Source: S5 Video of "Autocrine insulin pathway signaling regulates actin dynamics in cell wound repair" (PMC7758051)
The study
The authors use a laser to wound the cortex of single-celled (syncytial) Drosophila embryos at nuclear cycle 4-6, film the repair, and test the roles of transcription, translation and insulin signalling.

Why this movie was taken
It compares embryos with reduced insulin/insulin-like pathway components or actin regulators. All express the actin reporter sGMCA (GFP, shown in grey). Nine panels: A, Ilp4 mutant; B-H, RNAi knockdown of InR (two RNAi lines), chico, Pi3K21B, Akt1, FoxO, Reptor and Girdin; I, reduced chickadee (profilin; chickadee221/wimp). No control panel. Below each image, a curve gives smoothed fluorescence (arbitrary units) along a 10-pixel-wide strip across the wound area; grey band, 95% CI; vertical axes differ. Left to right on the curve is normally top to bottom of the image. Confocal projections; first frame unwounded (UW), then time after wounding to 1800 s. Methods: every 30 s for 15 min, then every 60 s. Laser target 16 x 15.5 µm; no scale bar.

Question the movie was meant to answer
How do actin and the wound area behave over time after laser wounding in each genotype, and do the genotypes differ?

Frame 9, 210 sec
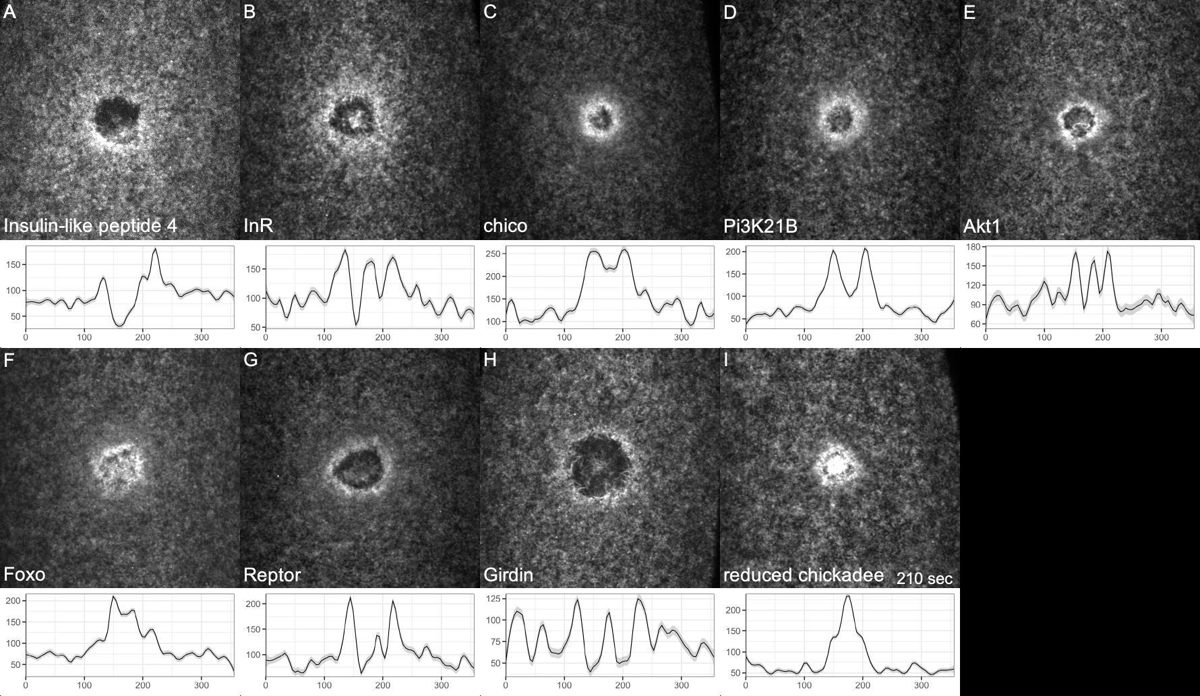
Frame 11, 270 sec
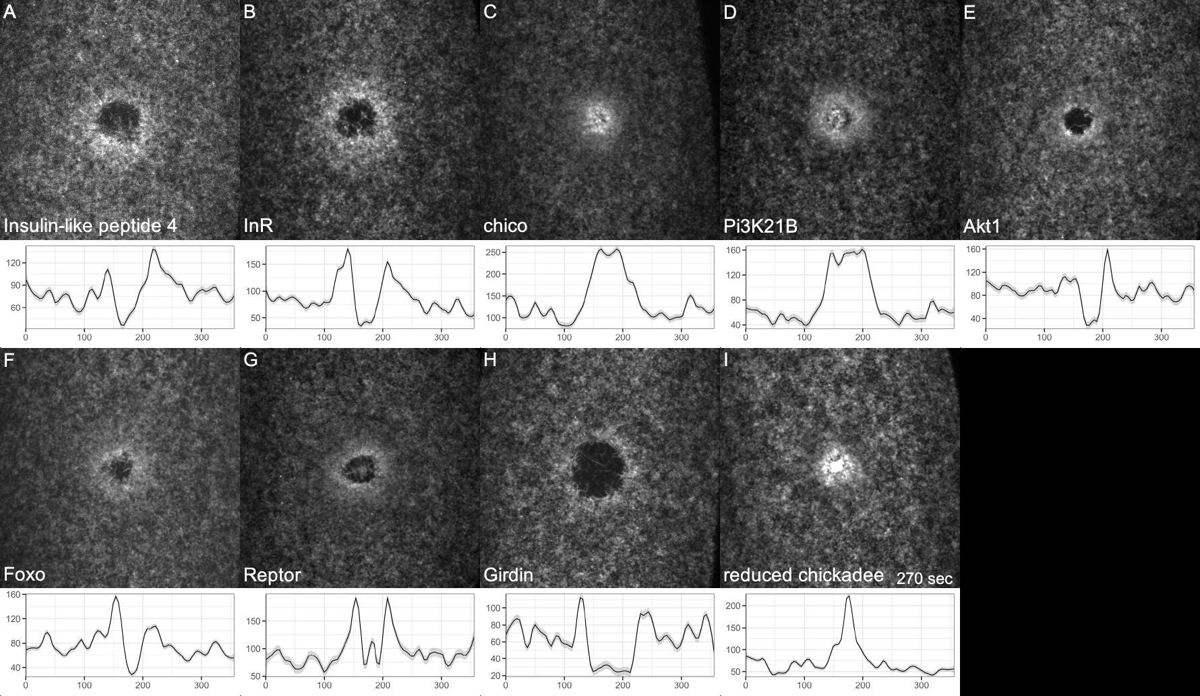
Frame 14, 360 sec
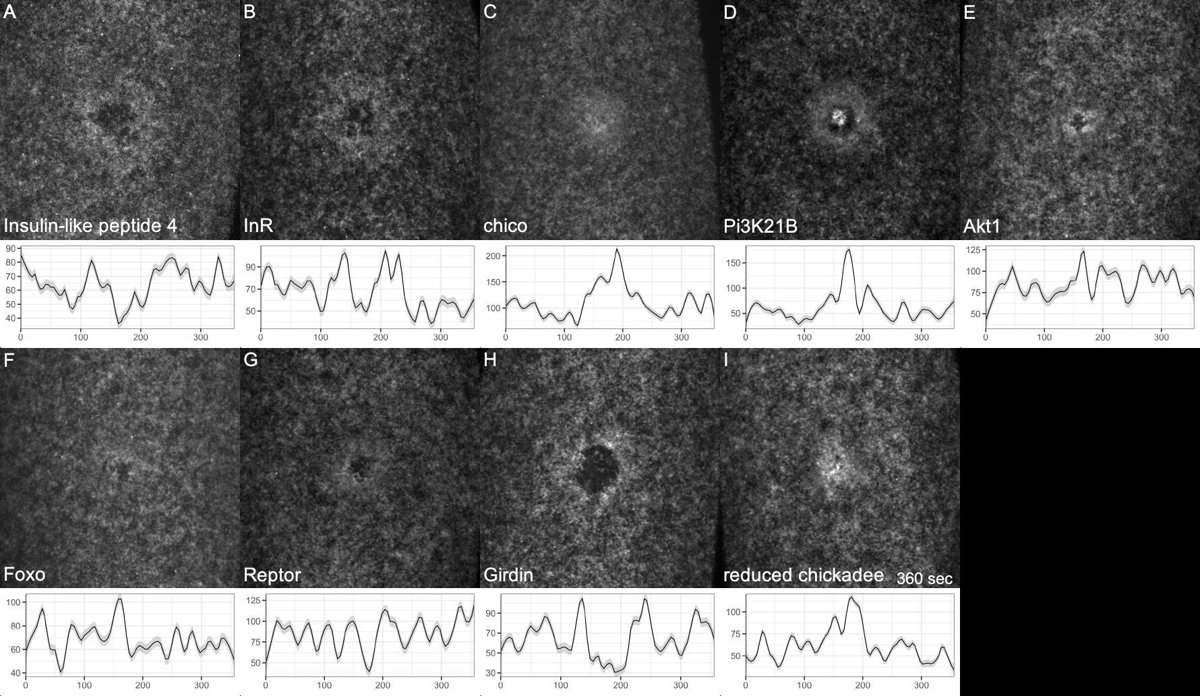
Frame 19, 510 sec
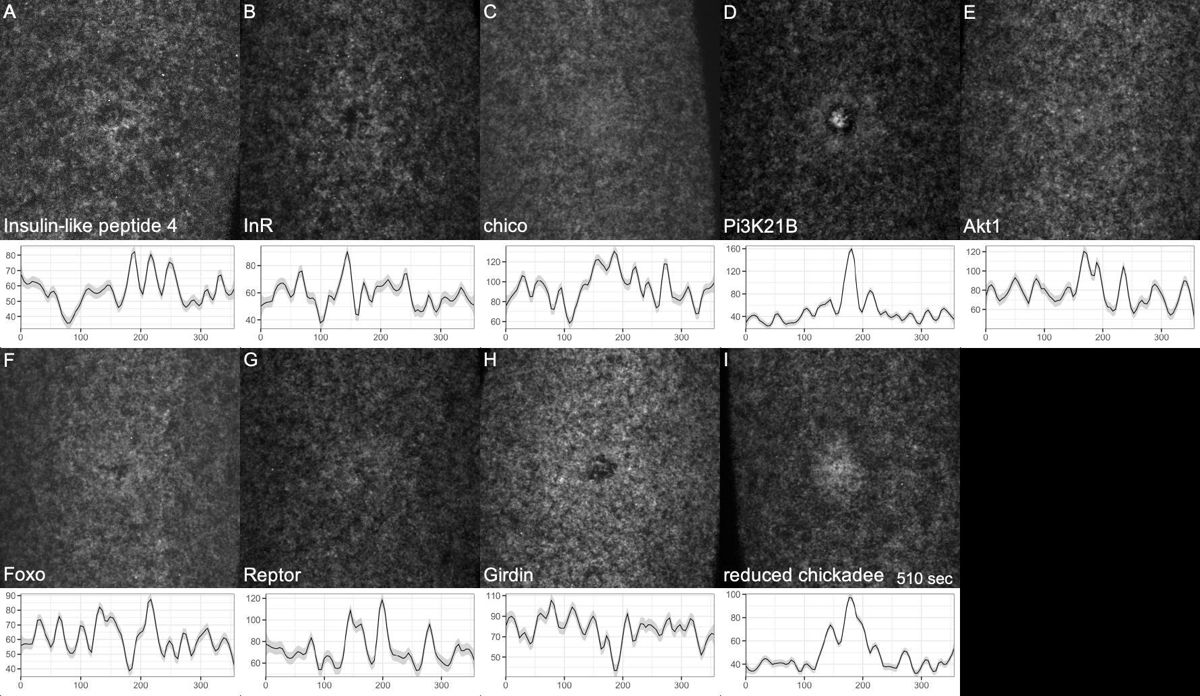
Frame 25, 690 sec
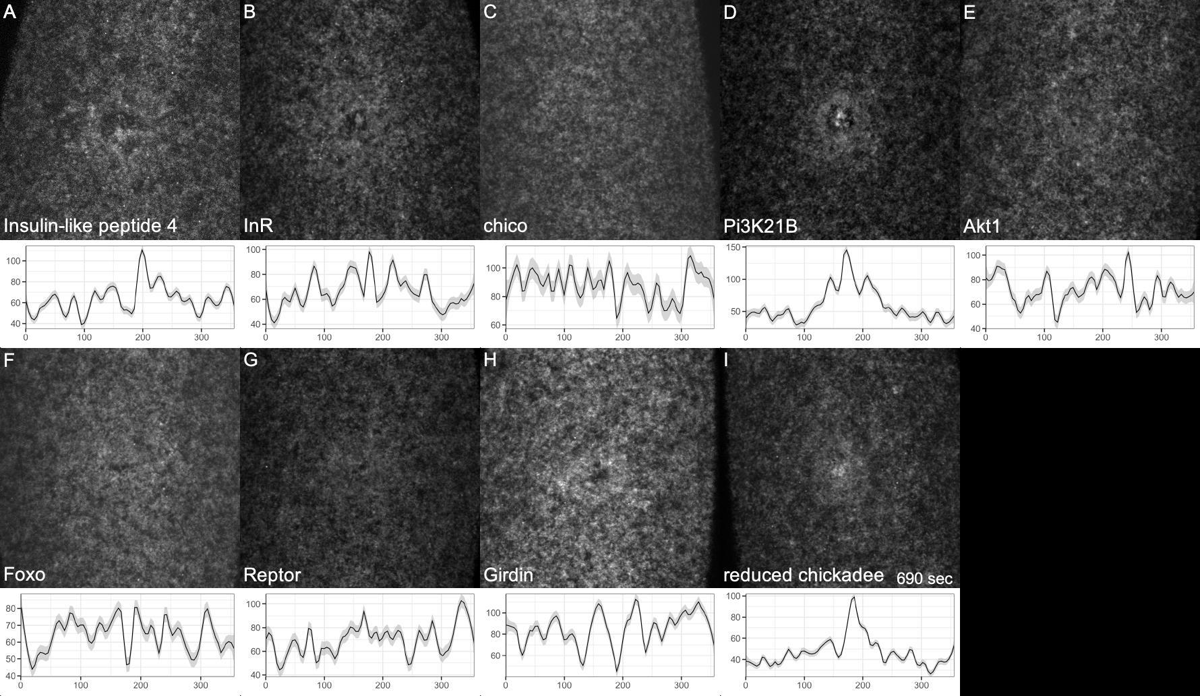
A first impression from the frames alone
Slow closure runs alongside islands of actin in the hole and a cortex-wide brightening. After 360 s the Girdin hole acquires isolated bright specks (390-420 s), becomes ragged, and loses most of its area by about 480 s. The whole cortex moves from its dim low near 390 s to a bright, dense mesh over the same interval. Inference: a cell-cycle rise in cortical assembly may complete a repair that the wound-induced response left unfinished, with islands merging with mesh at the margin. This could be coincidence in one embryo.

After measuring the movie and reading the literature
Wound closure starts before the cortex brightens
In one fly embryo with reduced Girdin, over half of the re-opened wound hole had closed before the embryo's surface actin brightened, and closure slowed at peak brightness, so the overlap is weak evidence that the cell cycle finishes repair.

The deciding tests (a nuclear marker, cycle arrest, repeat Girdin embryos) cannot be run on these videos. What follows concerns one Girdin embryo and a small comparison.

After wounding, the Girdin RNAi embryo fills its hole with actin, loses that actin by about 240 s, and is left with a dark hole that closes slowly. The first reader saw actin islands in this hole and whole-cortex brightening, and suggested that a cell-cycle rise in cortical assembly completes the repair.

The observation holds. Irregular specks appear from about 330-390 s and are strongest at 420-450 s, unlike the faint regular laser dots at 0-60 s. Distant cortex is lowest at 360-390 s and rises from 64 to 81 units by 540 s, on all sides, while the 8 other panels do not rise comparably. It rises again later, with an autocorrelation lag of 600 s. The paper gives about ten minutes per nuclear cycle, so a cycle origin is a reasonable inference, but untested.

The causal reading is not supported. The hole lost 57% of its area by 360 s, while the cortex dimmed, and 72% by 390 s. The edge moved at 3.5 px/min before the rise and 1.4 px/min at 450-570 s near peak brightness. This slow phase is real at 480-540 s, because the edge fit gives 10-11 px at the wound and 3-7 px at mock sites.

One measurement leans the other way: speed was 4.8 px/min at 360-450 s, as islands brightened and the rise began, though the intervals overlap. A small boost is not excluded.

One rule applied to all 28 embryos found six with a measurable re-opened hole. Late filling ran with a falling or flat cortex in five (InR, dhd, GstD2 falling; Akt1, CG31075 flat) and a rising one only in Girdin. CG31075 and InR re-enlarged during filling; without them the count is three of four. In these few embryos a rise was not needed.

The paper reports delayed Girdin closure. Its kymograph, apparently this embryo, shows the narrowing wedge and the bands, and mean area falls smoothly in at least ten embryos. Figures 4, 6 and 8 show similar wedges in other knockdowns, and S1 control RNAi wounds do not. Cycle-linked cortical contraction at this stage is published. What remains is a timing comparison in one embryo that argues against the proposed link.

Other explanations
1. Cycle-driven cortical assembly completes the repair. For: overlap at 420-480 s; islands brighten together with the start of the rise; possible acceleration at 360-450 s. Against: most area was lost earlier; the edge slowed at the peak; 5 of 6 embryos filled without a clear rise. Main driver about 5%; modest boost to late filling about 10%. Not excluded.
2. Imaging gain, focus or drift. Against: other panels did not brighten, four sides rose together, rise recurs; stacks were 17-20 µm. A focus change limited to this embryo is not fully excluded. About 5%.
3. Specks are laser marks on the vitelline membrane, described in Methods. Different time, brightness and arrangement. About 10%; concerns only the islands.
4. Threshold effect. The area plateau below 140 px is noise; the edge plateau stands above mock sites at 480-540 s but not clearly at 570 s (8.2 against up to 8.2 px).

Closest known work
Nearest, opened: PMC7758051 (source). Same embryo, same slow closure and open wound; the cortical bands are visible in its kymograph but not discussed in the passages read. Left as new: only the comparison of closure timing with cortical brightness, which came out against a link.
PMC9497110 (opened, passages): review of actin rings in cell wounds, including Girdin; keyword passages gave no cell-cycle link.
PMC10645513 (opened, passages): cortical contractions and flows in Drosophila cycles 4-6 (roughly 30 min in all); no wounds, and contraction rather than actin intensity.
PMC10918254 (opened, passages): Xenopus embryo wounds freeze cortical actin waves; wave features vary with the cell cycle; no closure-speed test in passages read.
PMC3616919 and PMC5636809: not opened, search hits only.
No paper found in 7 searches tests nuclear-cycle phase against closure of Drosophila cell wounds; this is not proof that none exists.

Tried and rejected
Rejected: gain change shared across panels and repeated frames; laser grid as the specks. The slow phase as a floor of the edge fit was tested at mock sites and rejected for 480-540 s. A first hole detector on all 28 embryos gave false late areas and was not used. A second detector gave examples (Ilp4, jbug) that the uniform rule did not select, so they are dropped from the count. Autocorrelation periods range 420-1020 s and many are weak: no general period is claimed. An automatic centre fit failed at 600-630 s and was replaced by fixed centres.

